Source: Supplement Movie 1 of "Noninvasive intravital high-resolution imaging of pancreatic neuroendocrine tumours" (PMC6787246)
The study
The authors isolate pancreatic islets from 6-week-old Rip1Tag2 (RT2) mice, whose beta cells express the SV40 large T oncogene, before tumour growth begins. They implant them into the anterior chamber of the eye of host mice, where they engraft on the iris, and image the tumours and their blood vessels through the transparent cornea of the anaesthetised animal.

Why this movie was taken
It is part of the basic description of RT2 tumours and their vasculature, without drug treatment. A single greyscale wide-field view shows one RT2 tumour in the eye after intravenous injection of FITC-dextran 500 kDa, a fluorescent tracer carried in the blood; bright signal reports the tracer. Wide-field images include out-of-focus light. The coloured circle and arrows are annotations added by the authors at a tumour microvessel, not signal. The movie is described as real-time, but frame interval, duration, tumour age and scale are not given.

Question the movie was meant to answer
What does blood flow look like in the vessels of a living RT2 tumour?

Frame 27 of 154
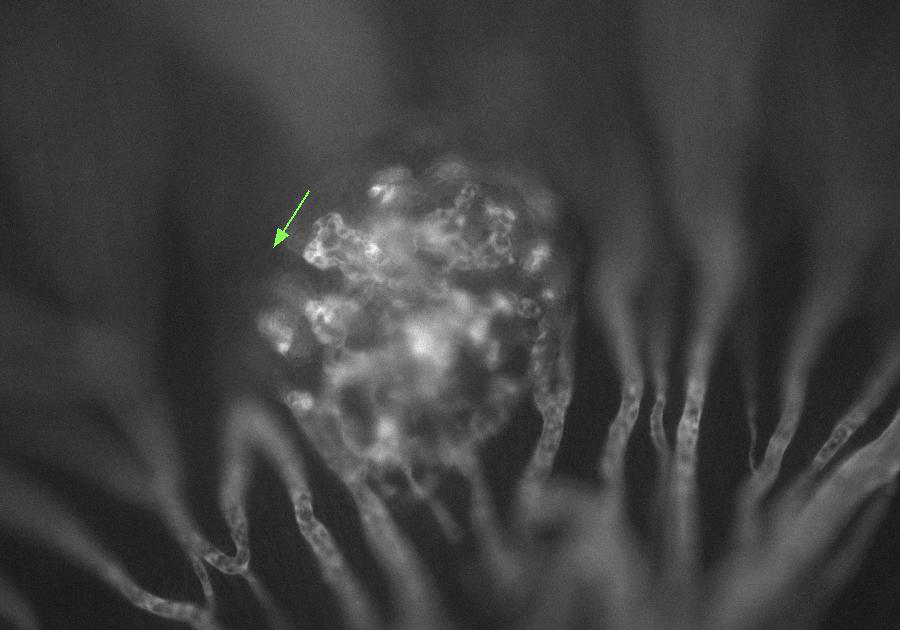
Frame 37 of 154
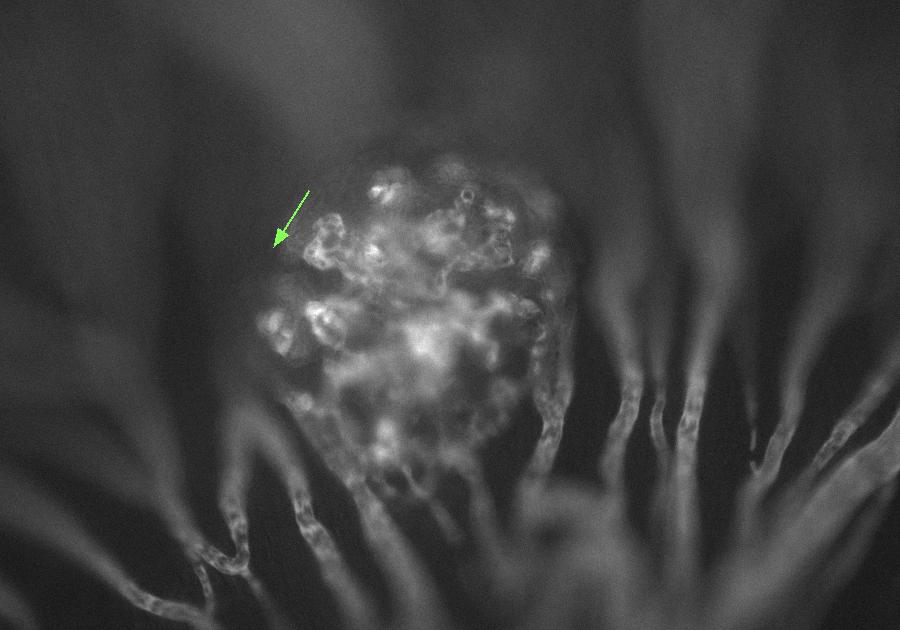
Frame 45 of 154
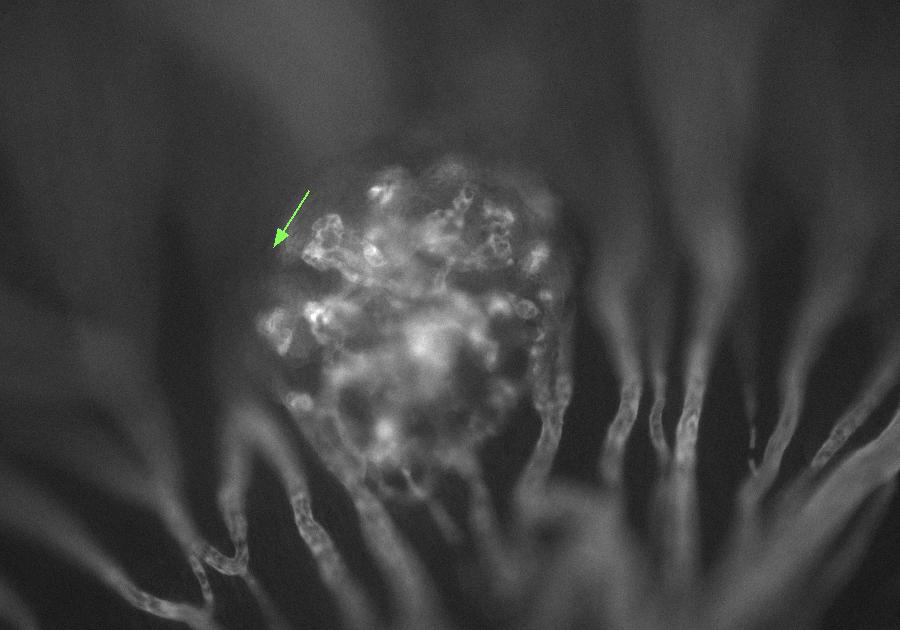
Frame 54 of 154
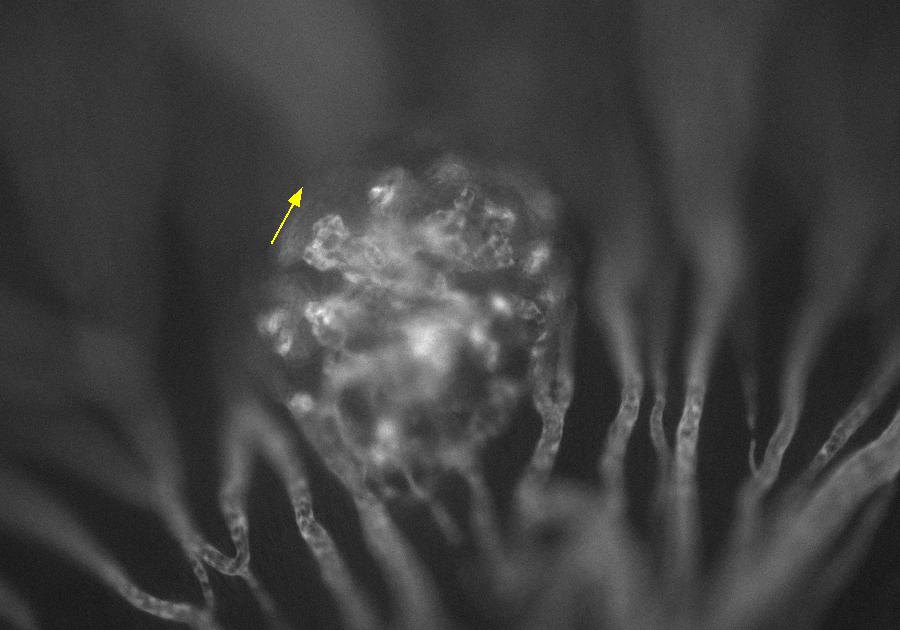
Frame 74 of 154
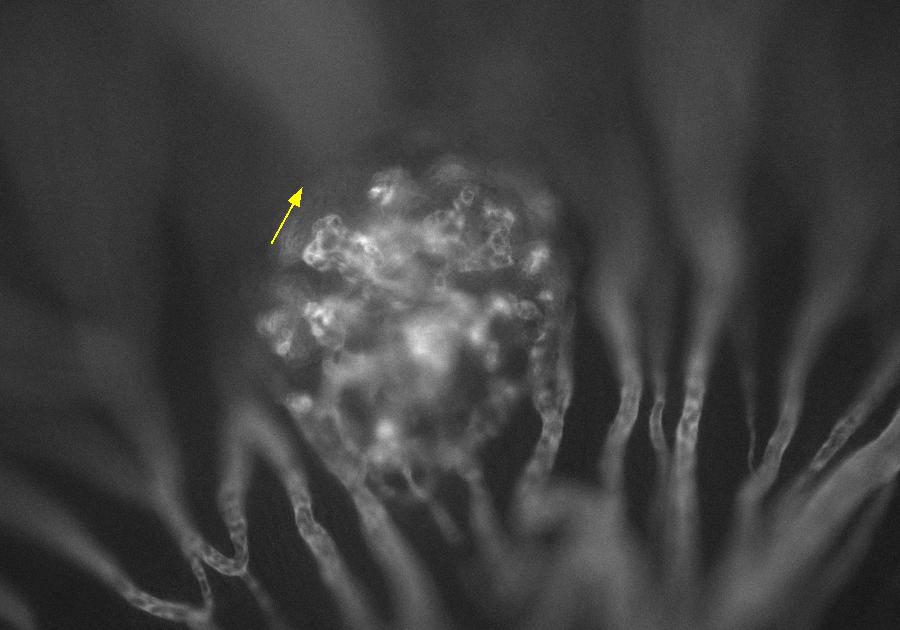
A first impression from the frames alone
The inner loop works only in one flow direction, and a still spot or ring returns at the same place in both reversed phases. Seen: the loop's tracer is restless during tip-directed flow and nearly still during base-directed flow. A compact bright spot or dark-centred oval occupies it around frames 27 to 49, and a ring appears there around frames 105 to 136. Inference: the loop may be a bypass that loses its pressure difference when the cluster runs backward, so switching direction removes one branch from service. Recurrence at one place favours a bend seen end-on, or a plasma pocket held there, over one chance red cell. A cell adhering repeatedly at a narrow point remains possible.

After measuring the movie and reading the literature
Tumour capillary outlet stalls whenever flow reverses
In one vessel loop of one living mouse tumour, flow ran backward twice, and both times a small spot where the loop seems to leave the focal plane went still and held dye at the same place; what causes the reversal was not tested.

What cannot be settled comes first. The movie has no depth information and no cell labels, so the vessel connections, any plug and the cause of reversal are untested. The only available test of cause, the order of events, does not favour a blockage at the visible site: it changes first in 0 of 3 transitions. Everything below concerns one loop in one tumour.

The observation itself holds. The authors' arrows mark three direction changes, and kymographs show reversals at frames 23-24, 48-49 and 105-106. A small site inside the rim is active in 2 of 2 forward phases (frame-to-frame change 10.0 and 8.5) and still in 2 of 2 backward phases (4.2 and 3.9), while background, iris vessels and another tumour cluster do not change. No shifted version of the phase labels matches this, and focus is constant. The still feature sits within about 1.3 px of one point both times. It is a bright spot the first time and a ring the second, and the second stall lasts to the final frame.

The whole loop does not stop. In backward flow the rim and its upper limb keep moving, more slowly, and a short inner branch carries signal toward them; the site beyond the junction is static. I infer an outlet bending out of focus, with a pocket of labelled plasma, perhaps with a red cell, held in the bend. A similar ring passes and clears at frame 75 in forward flow, which argues against a special adherent cell.

Two causes remain close. An upstream pressure or supply change could reverse the rim and leave this outlet too weakly driven to move cells. A branch some 75 px away becomes less active a few frames before the site stops at 2 of 2 onsets, and speeds up in the same step as the release. These dips are small, and the right trunk barely slows in the first reversal. Alternatively, an outlet blockage forces blood backward round the rim. That explains near-zero flow for tens of frames without fine pressure balance, but no plug is visible. I put these at about 42% and 33%.

The paper reports alternating direction with this movie, but not the still branch in the text I read; Figure 1 and the other movies show no flow. The nearest opened result, a model of looped networks, predicts vessels that switch or idle. What is new is small: a second branch that stops at one place in 2 of 2 reversals. Fast volumetric imaging with labelled leukocytes and platelets would decide.

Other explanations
1) Reversible blockage in or below the outlet that forces the rim backward. About 33%. For: a plug gives zero flow at any pressure; return to one place in 2 of 2 fits a narrow point; release coincides with faster flow in the branch at 445,275. Against: no plug seen; site first in 0 of 3 transitions; that branch dips earlier at 2 of 2 onsets.
2) Two stable flow states of a looped network from uneven red-cell sharing. About 12%. For: loop anatomy and abrupt switches; models predict such states. Against: in the model abstract the same redundant vessel either reverses or nearly idles; here one segment reverses and another idles. Haematocrit not measured.
3) Adherent leukocyte or platelet as the still object. About 8%. Against: the dark centre is about 6 px in profile, visually like red-cell shadows nearby, and a similar ring clears at frame 75. Not excluded without labels.
4) Site not connected to the rim in depth. About 4%. Against: streaks run from the upper limb toward the site in forward flow and switching is synchronous to within a frame or so.
5) Focus, drift, bleaching or editing artefact. About 1%: controls and focus flat.

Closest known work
PMC11757897 (opened in passages) is the nearest opened result apart from the source: models of looped networks, motivated by tumours, with several equilibria in which a redundant vessel flows either way or nearly idles with few red cells. Same: switching and idling in a loop. Differs: theory; here the reversing and idling segments differ.
PMC6787246 (source, opened in passages): same movie, alternating direction reported.
LEFT AS NEW: in one loop, a second branch stops at a fixed place in 2 of 2 reversals and restarts in the 1 return seen.
PMC9270315 (search abstract only): a redundant vessel can promote self-sustained oscillation in models.
PMC2033822 (search abstract only): intermittent flow and stasis in rat tumour venules, increased by NOS inhibition.
PMC13334891, PMC8962364, PMC12340613, search abstracts only: transient capillary stalls in brain; no coupled reversal mentioned there.
PMC12627478, PMC8142941 (opened in passages): islet red-cell speed and direction; nothing on reversal with a stalled outlet in the passages returned.

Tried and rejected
Blockage at the site as the first event: not supported, 0 of 3 transitions; I lowered it from first choice on rereading a check. Saturation: the ring's 95th-percentile brightness never exceeds 244 and few raw pixels in the box reach 254. 'The whole cluster just slows': partly true (rim ROI activity 6.8 and 6.2 forward, 4.4 and 4.05 backward), but the upper limb moves beside a static site. Forward-phase velocities in the inner branch, the branch at 445,275 and the ring exit are unreliable (r 0.43-0.53), and the upper limb in forward 1 is too (r 0.51, interquartile range -8.9 to 4.0); so whether the inner branch keeps its direction in both states is not shown, and entry of cells into the site in forward flow rests on the kymograph. Downward trunk: correlation peak at or near zero, not used. Frame 75 as a failed stall: the ring clears in about 2 frames and the rim stays near +3. Literature searches covered only openly licensed titles and abstracts.

